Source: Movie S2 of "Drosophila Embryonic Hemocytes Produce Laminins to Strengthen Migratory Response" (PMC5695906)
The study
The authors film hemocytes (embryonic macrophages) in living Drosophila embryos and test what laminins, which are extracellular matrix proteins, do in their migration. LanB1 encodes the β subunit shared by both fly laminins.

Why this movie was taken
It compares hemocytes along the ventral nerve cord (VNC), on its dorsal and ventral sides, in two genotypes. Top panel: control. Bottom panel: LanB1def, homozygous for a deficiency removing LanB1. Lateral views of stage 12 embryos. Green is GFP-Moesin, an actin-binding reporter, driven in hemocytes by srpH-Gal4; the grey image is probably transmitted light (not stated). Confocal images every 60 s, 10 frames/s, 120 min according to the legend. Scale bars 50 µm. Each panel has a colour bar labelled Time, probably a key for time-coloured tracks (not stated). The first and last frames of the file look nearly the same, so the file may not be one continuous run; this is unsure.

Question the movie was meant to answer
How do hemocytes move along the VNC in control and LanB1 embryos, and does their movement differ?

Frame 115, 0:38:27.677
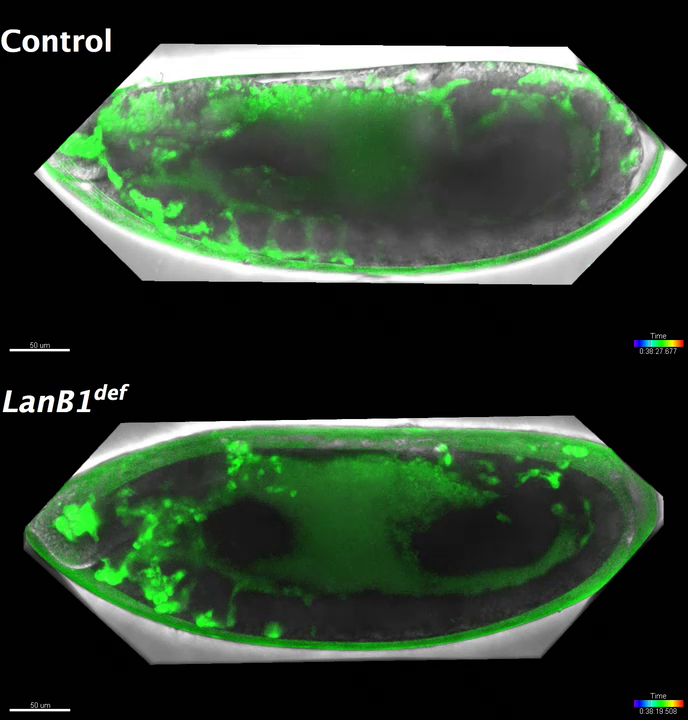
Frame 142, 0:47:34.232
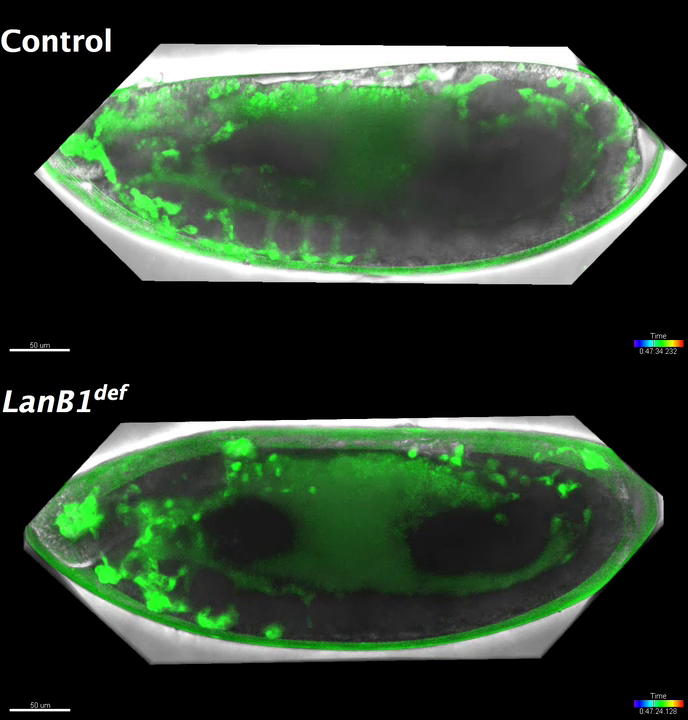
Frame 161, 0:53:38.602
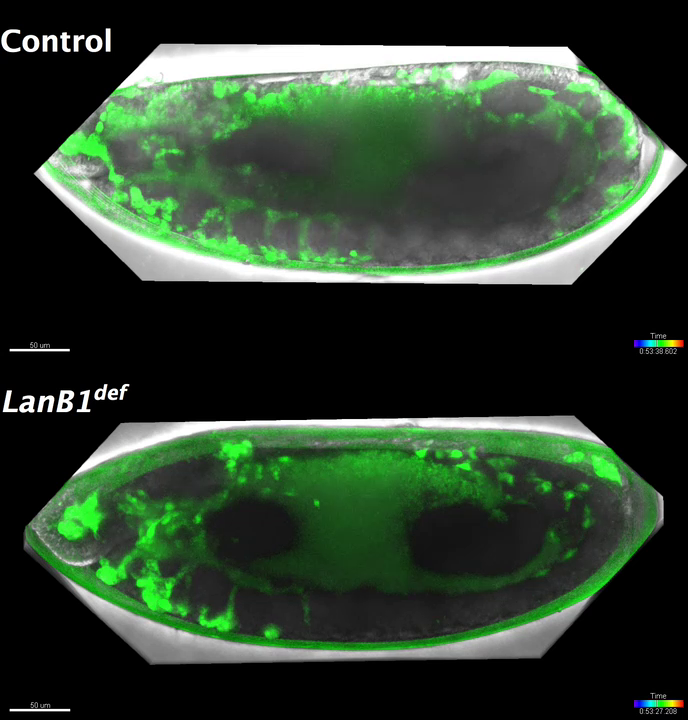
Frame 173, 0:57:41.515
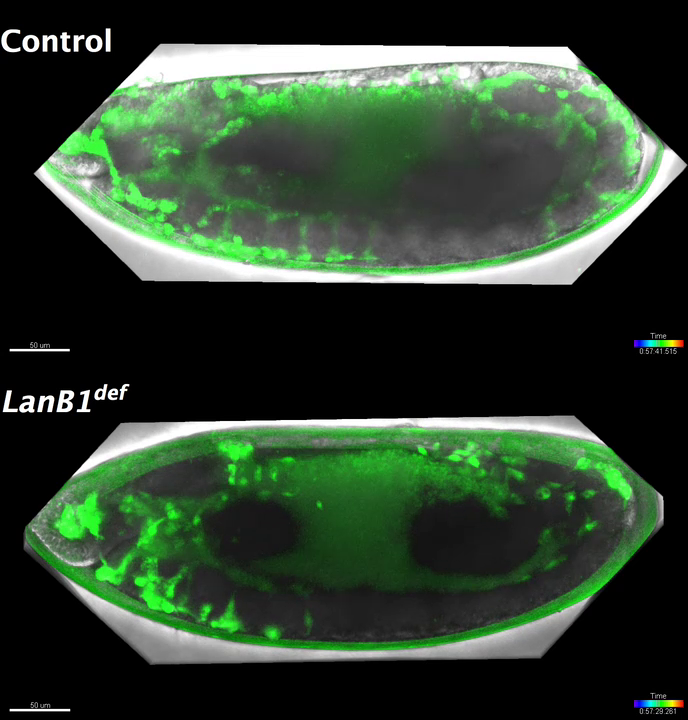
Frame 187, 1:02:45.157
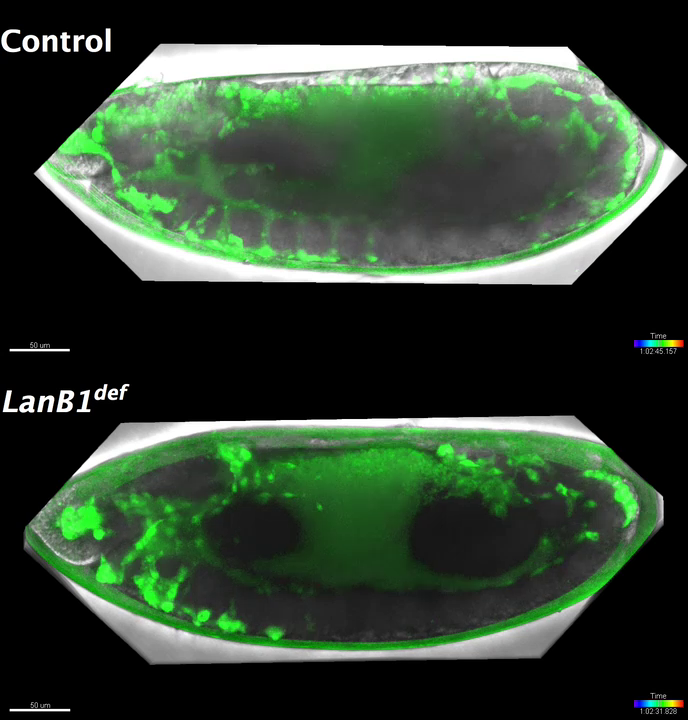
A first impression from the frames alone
Laminin-deficient ventral row seems to be built by dorsal-to-ventral crossing, one channel at a time, not by crawling along the face. Seen: three times a thread hanging from the dorsal face is lost as a body appears at its ventral foot (about 0:40-0:47 at the front cluster, 1:07-1:17 at the patch beyond the isolated cell, 1:33-1:41 one segment farther). No ventral body is seen arriving from the neighbouring segment. The two outermost deliveries run head to tail, about half an hour apart, and the farthest ventral body lies near the rearward limit of the head-derived dorsal signal. Established: hemocytes use both VNC faces and segmental channels. Inference: the dorsal front, dim in this plane, sets how far the ventral row can extend, and crossing needs laminin less than travel along the face.

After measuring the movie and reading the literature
Laminin-less macrophages reach nerve cord's belly through pores
In one fly embryo without laminin, two of the three reported macrophage arrivals beneath the nerve cord came down through its pores and one was mixed with crawling, but the control embryo also uses these pores, so the route itself is normal.

What cannot be tested comes first: there is one embryo per genotype, no nuclear marker and no second lateral movie of this tissue. The same-movie control also goes against any claim that crossing is special to the mutant.

Embryonic fly macrophages (hemocytes) leave the head and spread along both faces of the ventral nerve cord. The reader proposed that without laminin the ventral row is built by cells crossing from the dorsal face through segmental channels.

Two of the three reported events hold, one cleanly. The file holds 59 images about two minutes apart. At the rearmost channel a thread hangs from the dorsal face from 70 min, then a body slides down: its centroid falls from 52 to 23 pixels above the embryo edge between 91 and 103 min, about 2.2 um/min, while dorsal signal there drops to zero. It halts short of the ventral face. One channel forward a body descends at 64-76 min, but its brightness grows more than the thread could supply, so part of it came from another depth. At the front cluster a lobe had already crawled along the ventral face to the thread's foot. The two outermost gaps stay nearly empty, while the gap behind the front cluster gains some signal late. The ventral front drifts headward, then jumps about one segment, twice. So 2 of 4 ventral units are seen to arrive by channel.

The control also shows threads before ventral bodies, and a cell near the rear descends a channel at 85-97 min. Its front makes one early jump too, but then creeps between channels, which is not seen beyond the mutant's front cluster.

The paper reports slower migration, worse ventrally, and failed separation of cord and epidermis. That could explain lost face crawling; this is inference. The passages read do not describe how ventral cells arrive. Supplementary Figure S1 shows discrete ventral clumps and, in one mutant, a dorsal row running beyond the last anterior clump, against the idea that the dorsal front limits the ventral row. Whether crossing needs laminin less is untested.

Segmental dorsoventral channels and macrophages in midline pores are already in print. Evans 2010 and Comber 2013 remain unread.

Verdict: a plausible new case of a known route, limited to two bodies in one embryo. Tracking nuclei in deep stacks of several control and mutant embryos would settle it.

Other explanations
1. Normal wild-type filling, only slower (~30%). For: control shows columns before ventral bodies at x~355 (8-24 min), a descent at x~490, and one early front jump. Against: control then creeps and bridges between channels; the two outermost mutant gaps do not fill by 117 min.
2. Cells enter focus from lateral or other z-planes (~15% as the main cause; a likely part of E2). For: E2 gains far more signal than its thread held and fades at 61-63 min; E3's total also rises. Against: E3 is a continuous downward slide with dorsal signal going to zero.
3. Face crawling feeds the row. Seen at the front cluster before ~45 min, possible at x 240-275 late, not seen in this plane at the two outer gaps.
4. The dorsal front sets the extent of the ventral row (~10%). For: dorsal-band contrast peaks from the head side reach only x~340, but yolk glow hides dim cells. Against: in fixed LanB1 embryos Fig S1B shows, and S1F appears to show, a dorsal row farther back than the last anterior ventral clump, though these could be deeper tissue rows.
5. 'Crossing needs laminin less than face travel': untested. Two mutant descents (~1.4 and ~2.2 um/min) and one measured control descent, no statistics.
6. Splice, drift, bleaching: held frames and one wrap at the end; drift is headward, opposite to the jumps.

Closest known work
NEAREST OPENED: PMC5695906 (source): same genotypes, ventral worse than dorsal, separation defect. Left as new: two outer ventral bodies arriving by channel and a stepwise front, in 1 mutant embryo.
PMC5714436 (opened, passages): Collagen IV beneath hemocytes and 'in the segmentally spaced dorsoventral channels of the VNC'; hemocytes separate VNC from epithelium. Same anatomy; no laminin-mutant crossing in the passages read.
PMC7428013 (opened, passages): macrophages 'within the midline pores that span this structure' and along both sides of the VNC. Same pore occupancy; not laminin.
PMC4194352 review (opened, passages): migration confined between VNC and epithelium; integrin mutants fail in separation; no dorsal supply in the passages.
PMC11802916 (opened, passages): confinement, dispersal classes.
PMC3744071 (opened, passages): integrins in pupal hemocytes; different stage.
PMC2830251 (opened, passages): single ventral line by end of stage 13.
Evans 2010 and Comber 2013 are cited but were not returned by the searches and not read; either could describe crossing.

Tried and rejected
Rejected: E1 as a clean delivery (crawling lobe); E3 as a landed body (~8 um above E2's settled level at the end); dorsal front as the limit (Fig S1B). Signal conservation as a test of translocation came out against simple translocation: E2 14 to 259 units, E3 24 to ~150. The isolated body's ventral signal also rises 206 (64 min) to 486 (109 min) with a thread above it at 67-83 min; more supply or focus cannot be told apart. Dorsal-cell search reached only x~340 and is limited by yolk glow. Head-to-tail order rests on two events. Front position used one threshold. Repeat in other embryos, nuclear origin and laminin-dependence of crossing could not be tested.

